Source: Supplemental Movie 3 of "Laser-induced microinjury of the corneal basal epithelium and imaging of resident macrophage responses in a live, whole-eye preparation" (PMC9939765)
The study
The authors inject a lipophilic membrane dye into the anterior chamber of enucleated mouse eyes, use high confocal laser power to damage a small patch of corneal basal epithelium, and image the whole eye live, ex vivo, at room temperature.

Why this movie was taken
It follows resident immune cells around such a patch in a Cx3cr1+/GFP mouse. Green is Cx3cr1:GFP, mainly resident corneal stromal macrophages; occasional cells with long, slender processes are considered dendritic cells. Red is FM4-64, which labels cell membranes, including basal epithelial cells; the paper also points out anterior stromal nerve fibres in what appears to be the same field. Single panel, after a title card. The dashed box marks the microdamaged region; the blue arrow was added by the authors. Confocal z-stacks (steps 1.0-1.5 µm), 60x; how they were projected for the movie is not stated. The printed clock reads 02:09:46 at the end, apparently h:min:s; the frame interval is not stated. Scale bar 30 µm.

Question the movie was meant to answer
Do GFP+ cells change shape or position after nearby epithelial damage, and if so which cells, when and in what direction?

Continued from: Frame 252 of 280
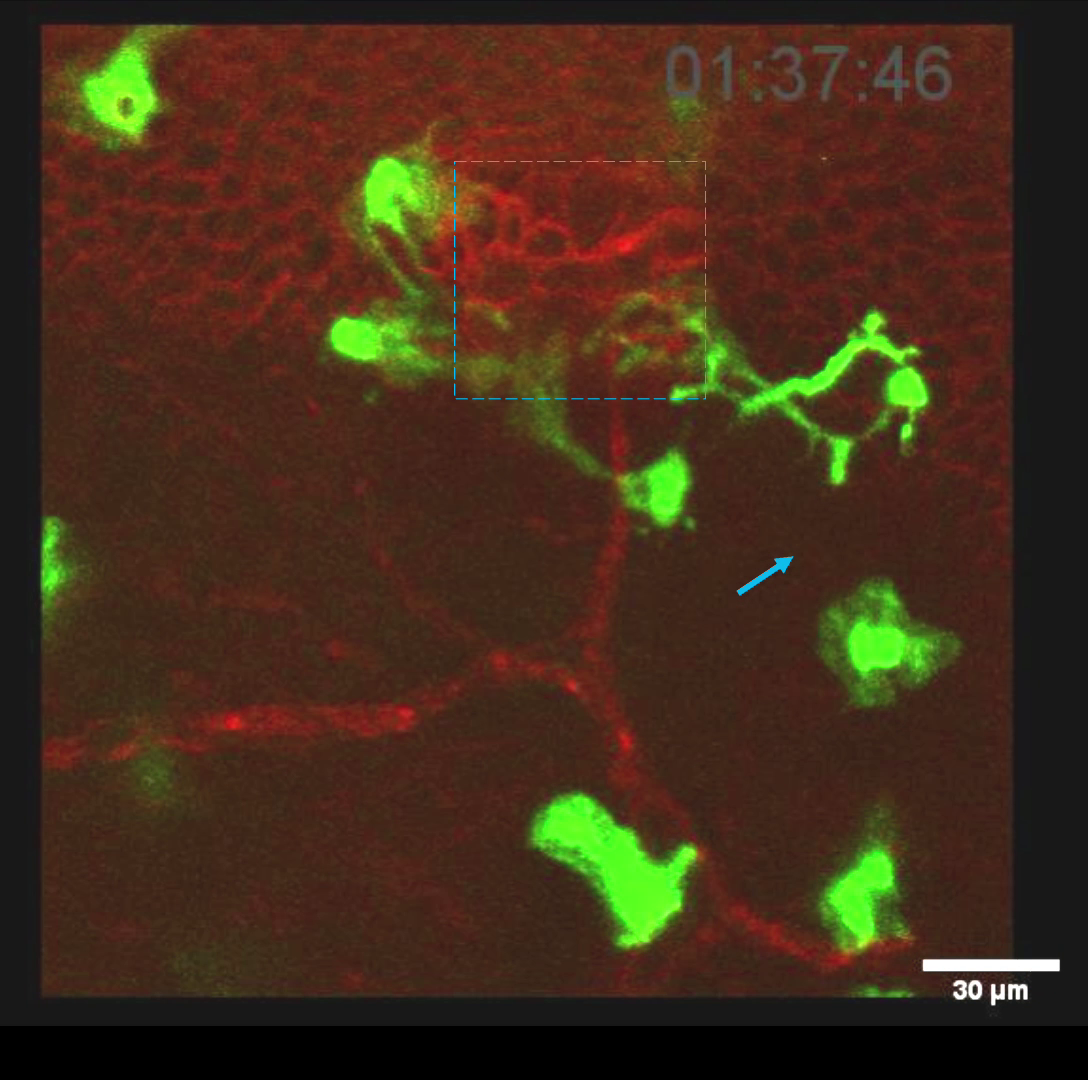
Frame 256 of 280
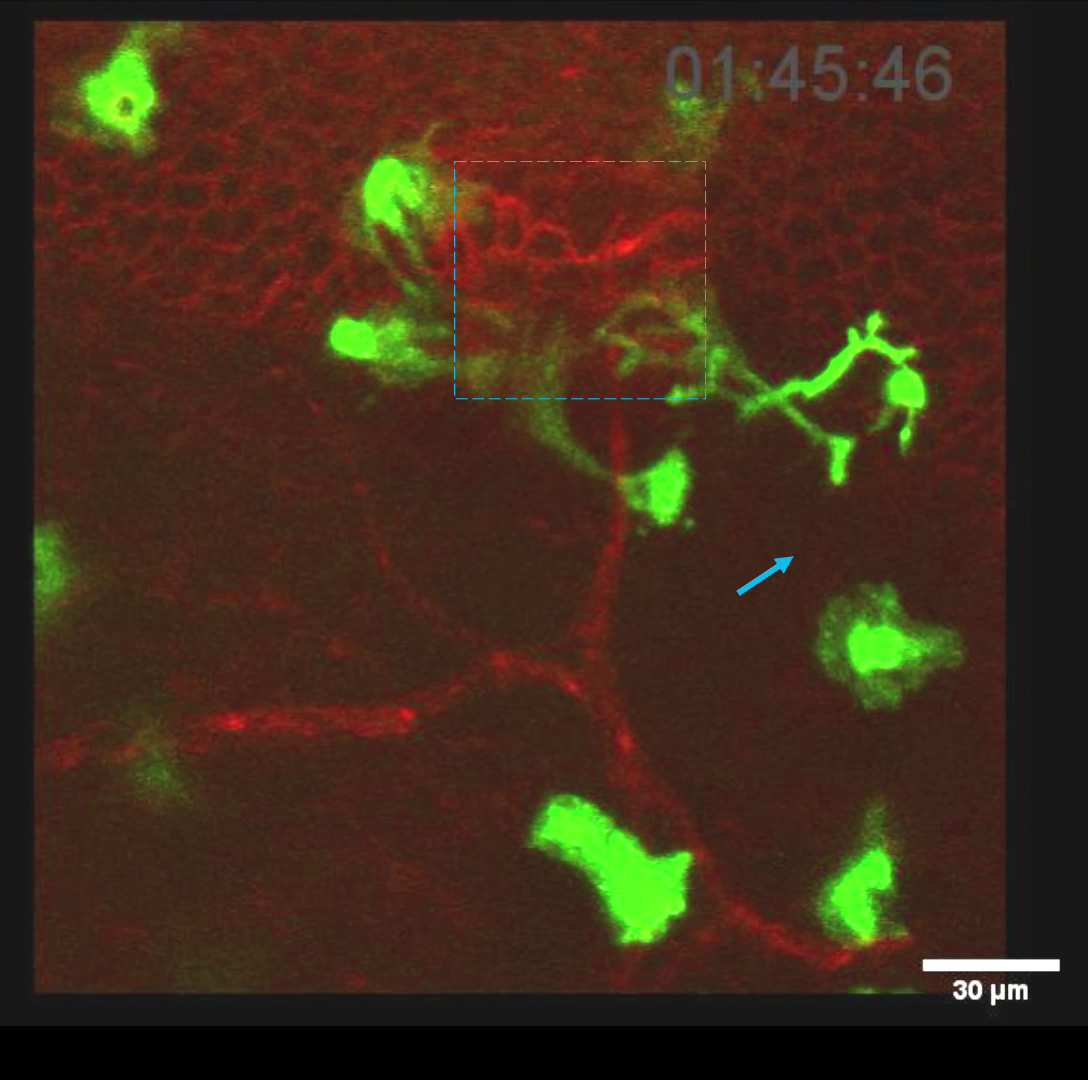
The cells around the injury keep their wound-facing shapes at about 106 minutes. The dendritic cell's branch along the lower edge of the patch dims but its tip holds its ground or gains about 1 µm, so the fading is probably a depth effect rather than withdrawal. The right-hand macrophage's inner loops reach perhaps 2 µm further than at 90 minutes, and a thin strand at its rear, linking its foot toward the dendritic cell's rounded end, largely disappears. This fits a macrophage thinning behind while its front stays attached inside the patch, although altered depth could hide thin processes. The cells below and to the left show no clear net advance.

The arrowed cell narrows its outward lobe into a point and ruffles its opposite margin without moving its body. The large macrophage by the lower nerve fills the notch beside its corner projection. Both changes fit local surveillance. Damaged basal cells retain bright, irregular FM4-64 outlines, showing no clear repair.

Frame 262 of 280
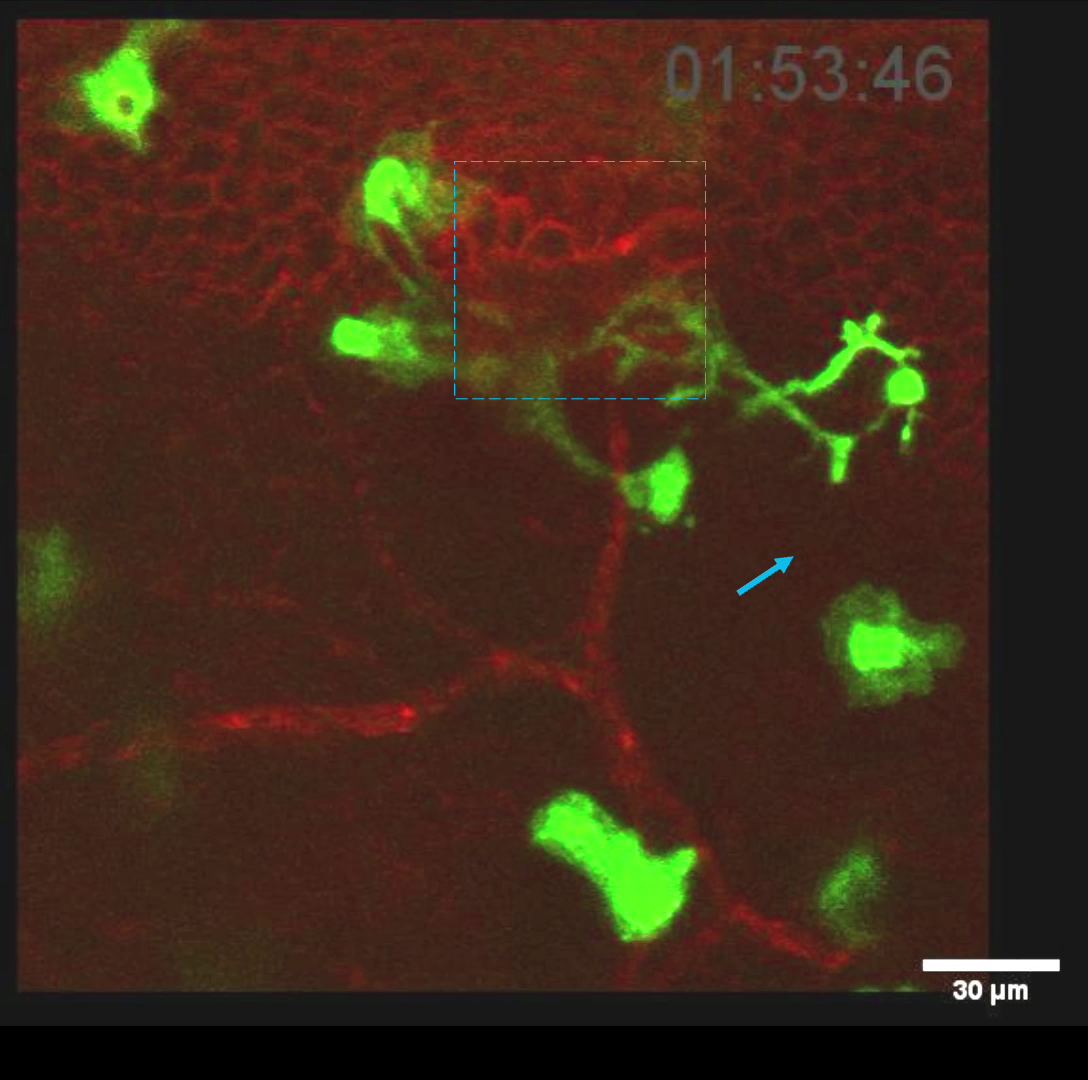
The macrophages around the injury stay polarized toward it at nearly 114 minutes, with little net advance: the right-hand macrophage's inner loops hold their position. The overlapping dendritic cell continues to remodel. Its strand along the lower patch edge is brighter, more continuous and about 1 µm longer, as the inner end of its arch thins and a small knob appears on it. This probably reflects local actin turnover in an anchored cell. The faint rear strand of the macrophage partly returns, so its earlier loss was reversible or a depth effect.

The arrowed cell fills the notch between its outward and lower lobes and draws in its injury-side margin by about 2 µm, with its body stationary. This still fits surveillance.

The lower right cell fades together with the adjoining nerve end and other dim macrophages, favouring lost depth coverage over death or departure. The fan of the cell below also dims, so retraction cannot be inferred. Damaged basal cells keep rounded FM4-64 outlines, without clear repair.

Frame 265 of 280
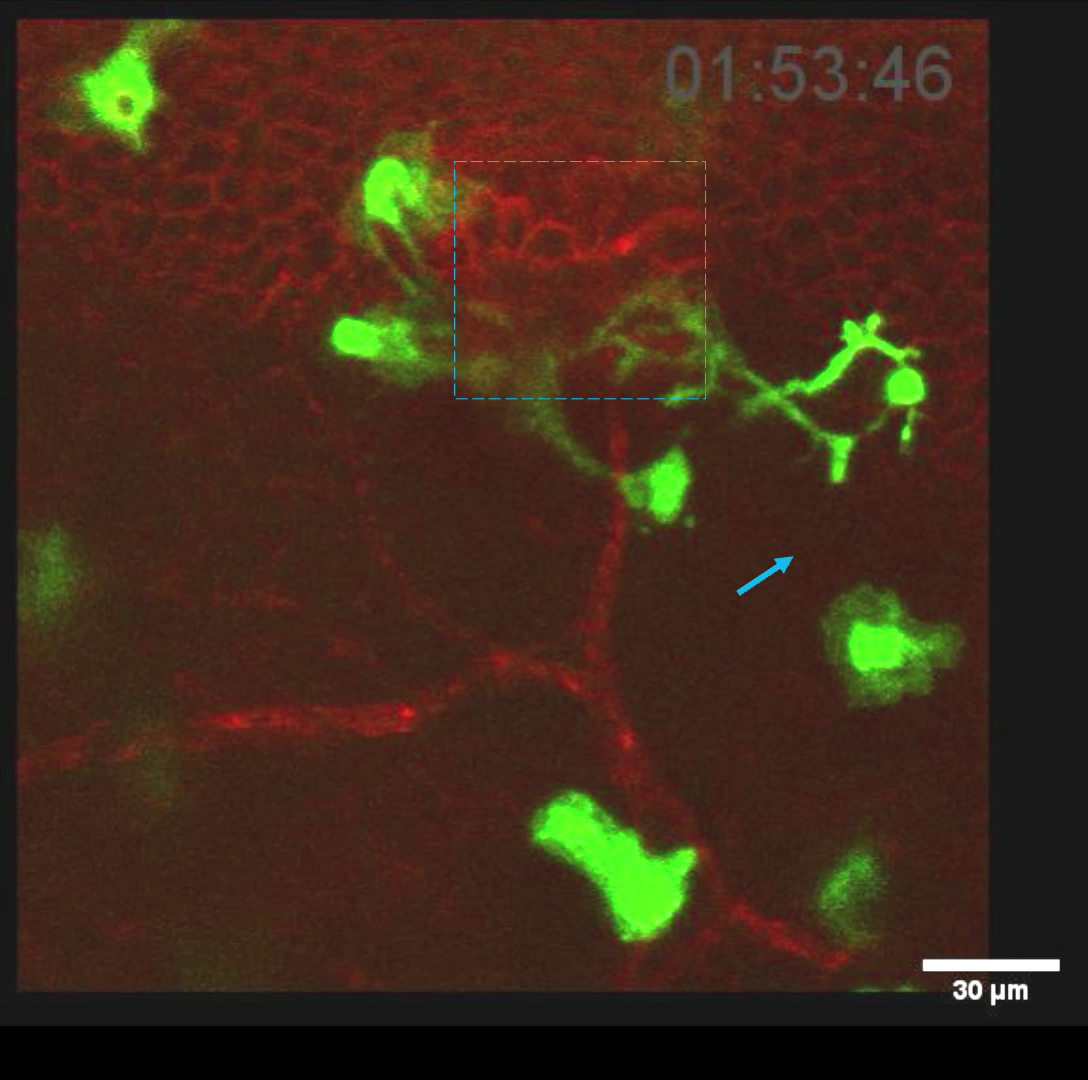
The macrophages, nerve and basal cells have had no further time to act: the clock stays at 01:53:46 and the same time point is being held. The stillness therefore says nothing about arrested motility or a lost cue.

The held view does let the distance question from the start be checked. The cells with wound-directed processes have their main bodies roughly 12-40 µm from the patch edge, whereas the arrowed cell, the upper left corner cell and the large macrophage by the lower nerve lie about 60-100 µm away and have shown no sustained directed extension. That pattern fits a short-range signal that is diluted or degraded as it spreads, but a few cells, measured without depth, cannot establish a cutoff. Distance may also not be the whole explanation: in a companion recording of another injury, a cell with low MHC II centred only about 30 µm from the patch did not extend, while an MHC II+ cell did. The right-hand macrophage spans about 55-60 µm from its rear foot to its inner tips; the dendritic cell overlapping it is a second cell, about 50 µm from its rounded end to its branch tip.

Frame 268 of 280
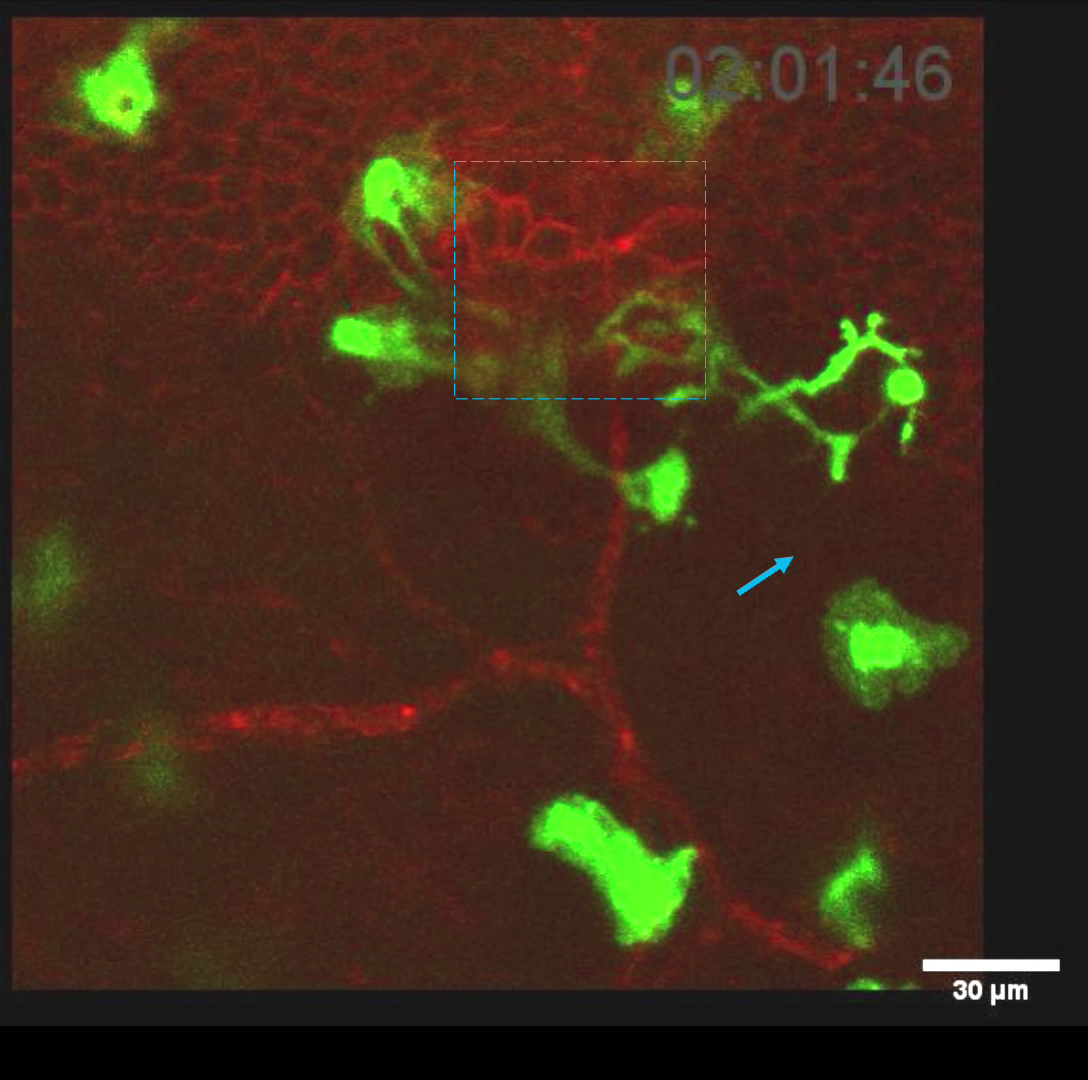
The macrophages around the injury keep their wound-facing processes at about 122 minutes, with no clear net advance. The right-hand macrophage's looped tips look sharper inside the patch while its rear foot stays put, and the overlapping dendritic cell keeps its arch, rounded end and two-pronged branch, suggesting persistent, probably adhesion-held scaffolds. The lower right cell also sharpens into a bright crescent in the same eight minutes, so restored depth coverage may explain much of the added detail.

A GFP-positive cell just above the patch becomes much brighter, with its visible body perhaps 10-15 µm from the damaged edge. Signal came and went there with earlier focus changes, so this is probably an existing cell coming into focus rather than a recruit, although upward movement through the tissue cannot be excluded.

The arrowed cell reopens notches along its lower margin and tapers its outward lobe around a stationary body, again fitting local surveillance. Damaged basal cells keep their irregular, bright FM4-64 outlines, without evidence of repair.

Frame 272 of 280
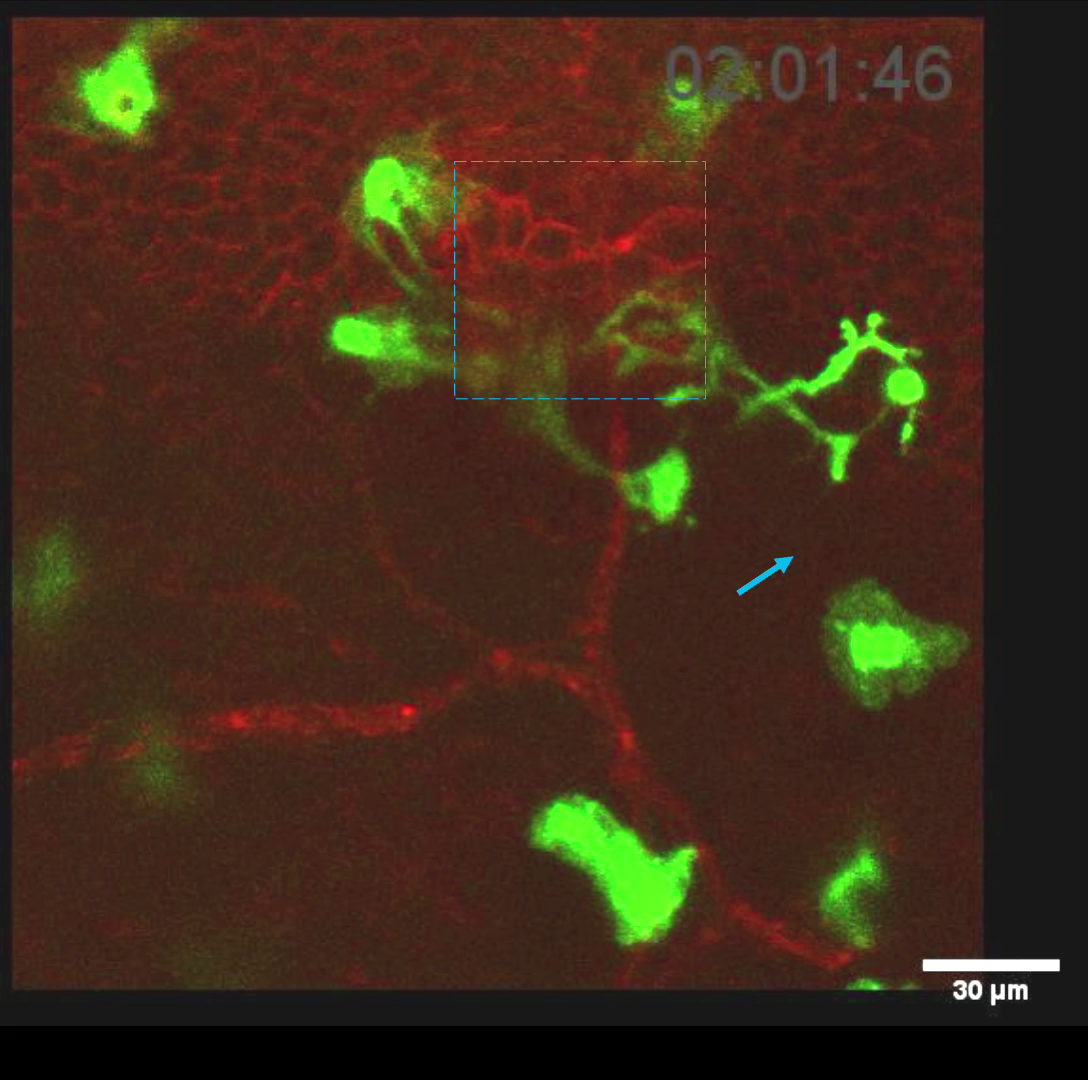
The macrophages, nerve and basal cells have had no further time to act: the clock stays at 02:01:46 and the same time point is being held, so the stillness says nothing about whether the response has ended.

The held view does bear on identity. What looks like one branched right-hand cell is two overlapping cells. The bright arch, the rounded end, the bead below it and the two-pronged branch on the lower patch edge form one cell in a companion recording taken in its plane, where the authors call it dendritic; the bead lies on a continuous thin process there, so it need not be a shed fragment. That cell was already slender at clock zero and is therefore not a macrophage drawn out by the injury. The loops inside the patch, the thin strand behind them and the short rear foot belong to the macrophage, which began as a broad sheet and has been stretched toward the wound over two hours. GFP from the Cx3cr1 locus labels both, so the dendritic identity rests on shape. The arrowed cell and the large macrophage by the lower nerve remain broad and compact.

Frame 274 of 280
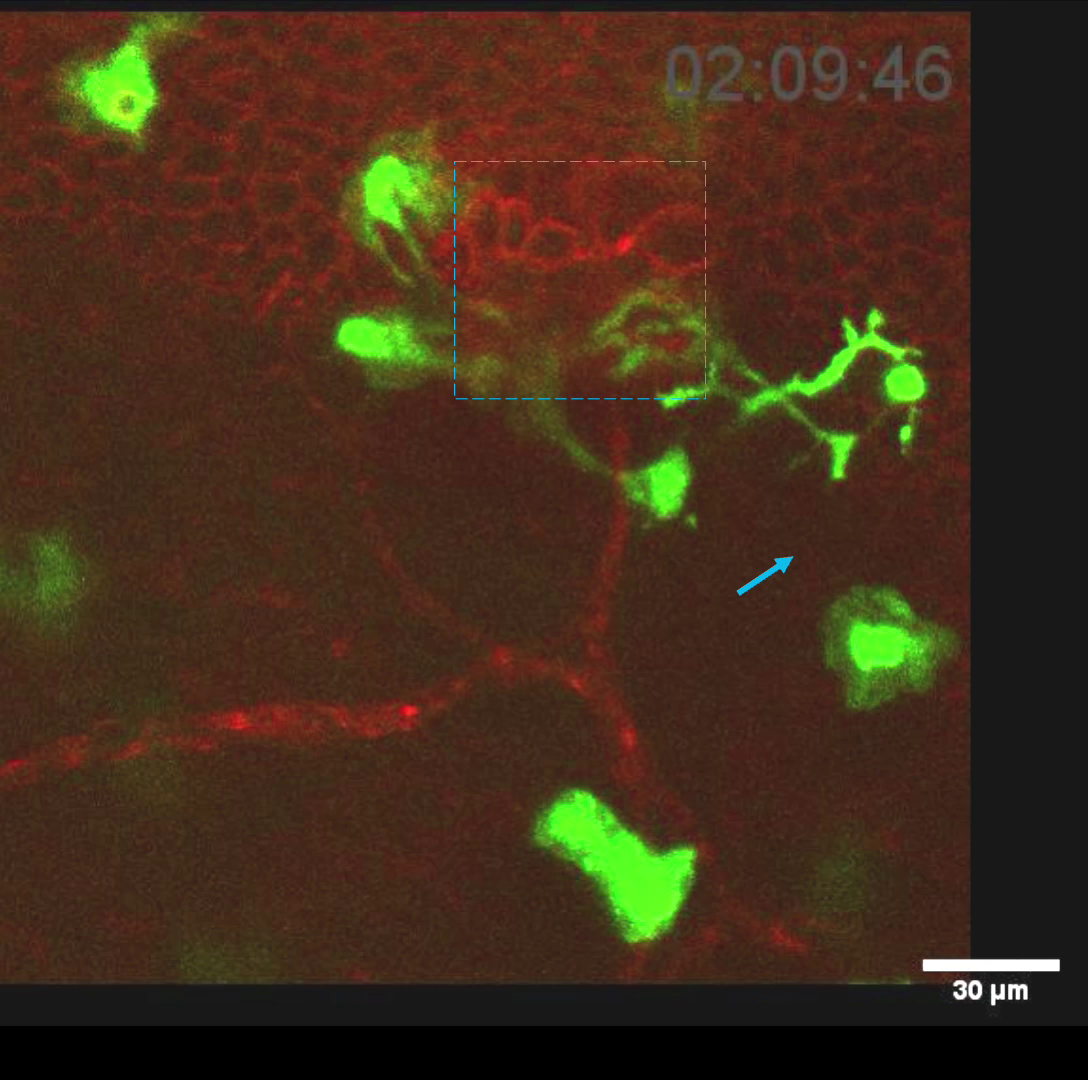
The macrophages around the injury end the recording at about 130 minutes still polarized toward it, without clear net advance. The right-hand macrophage's inner loops look more finger-like, while its rear strand fades again and remains unreliable as evidence of growth or pruning. The overlapping dendritic cell's prong along the lower patch edge is brighter and more continuous, its tip now about 11 µm past the patch corner, with its arch and rounded end in place.

The cell above the patch dims back to near invisibility as the lower right cell and adjoining nerve end fade. This strengthens the view that its brightening eight minutes ago was a focus change, not recruitment.

The arrowed cell draws in its upper and outward margins by about 2 µm and reshapes its lower notches around a stationary body, fitting local surveillance. Overall, nearby macrophages sustained wound-directed extension, and a dendritic cell extended a shorter branch, consistent with a short-range cue that was never visualized. The bodies of the lower and left-hand cells barely moved, but much of the right-hand macrophage's visible GFP shifted into the patch, so where its cell body lies is uncertain. Damaged basal cells keep irregular, bright FM4-64 outlines, without clear repair.

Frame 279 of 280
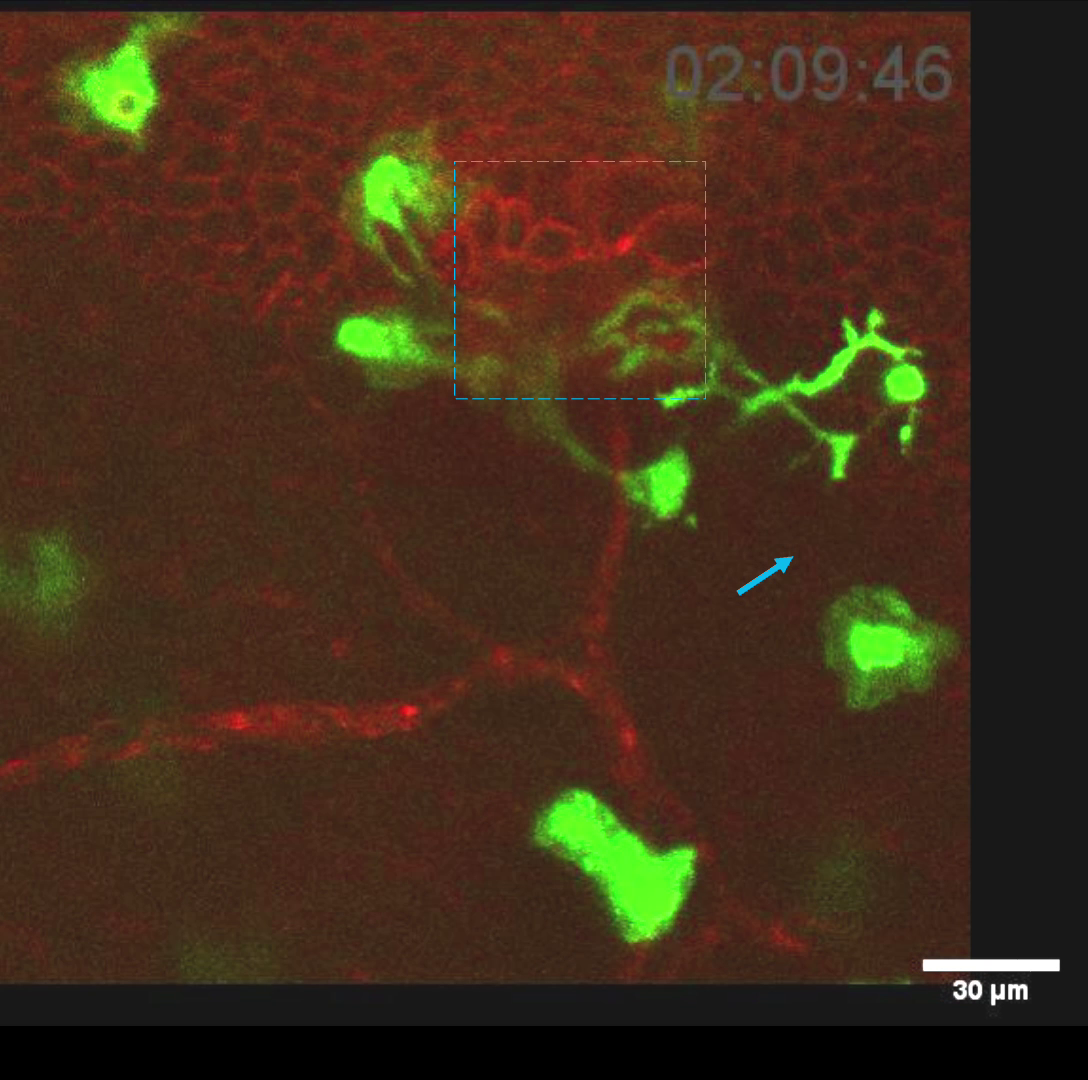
The macrophages, nerve and basal cells have had no further time to act: the clock stays at 02:09:46 and the last time point is held, so the stillness does not show that the response has ended. The nearby cells are last seen with processes in or at the injured patch, so this movie captures their extension and remodelling but not its resolution.

The macrophage far from the injury, in the upper left corner, contains a round spot about 4-5 µm across where GFP is reduced. Because free GFP normally enters the nucleus, this is more likely a vacuole or large endosome than a nucleus, though a gap between folds could look similar. It was visible from early on, and its distance from the patch gives no reason to link it to uptake of damaged basal cells.

This movie has no uninjured interval, so the link to damage rests on proximity, shared direction and persistence. A companion recording of an undamaged cornea supports it: macrophages there ruffle and swap small lobes for 56 minutes while their bodies stay within a few micrometres and no common direction emerges.

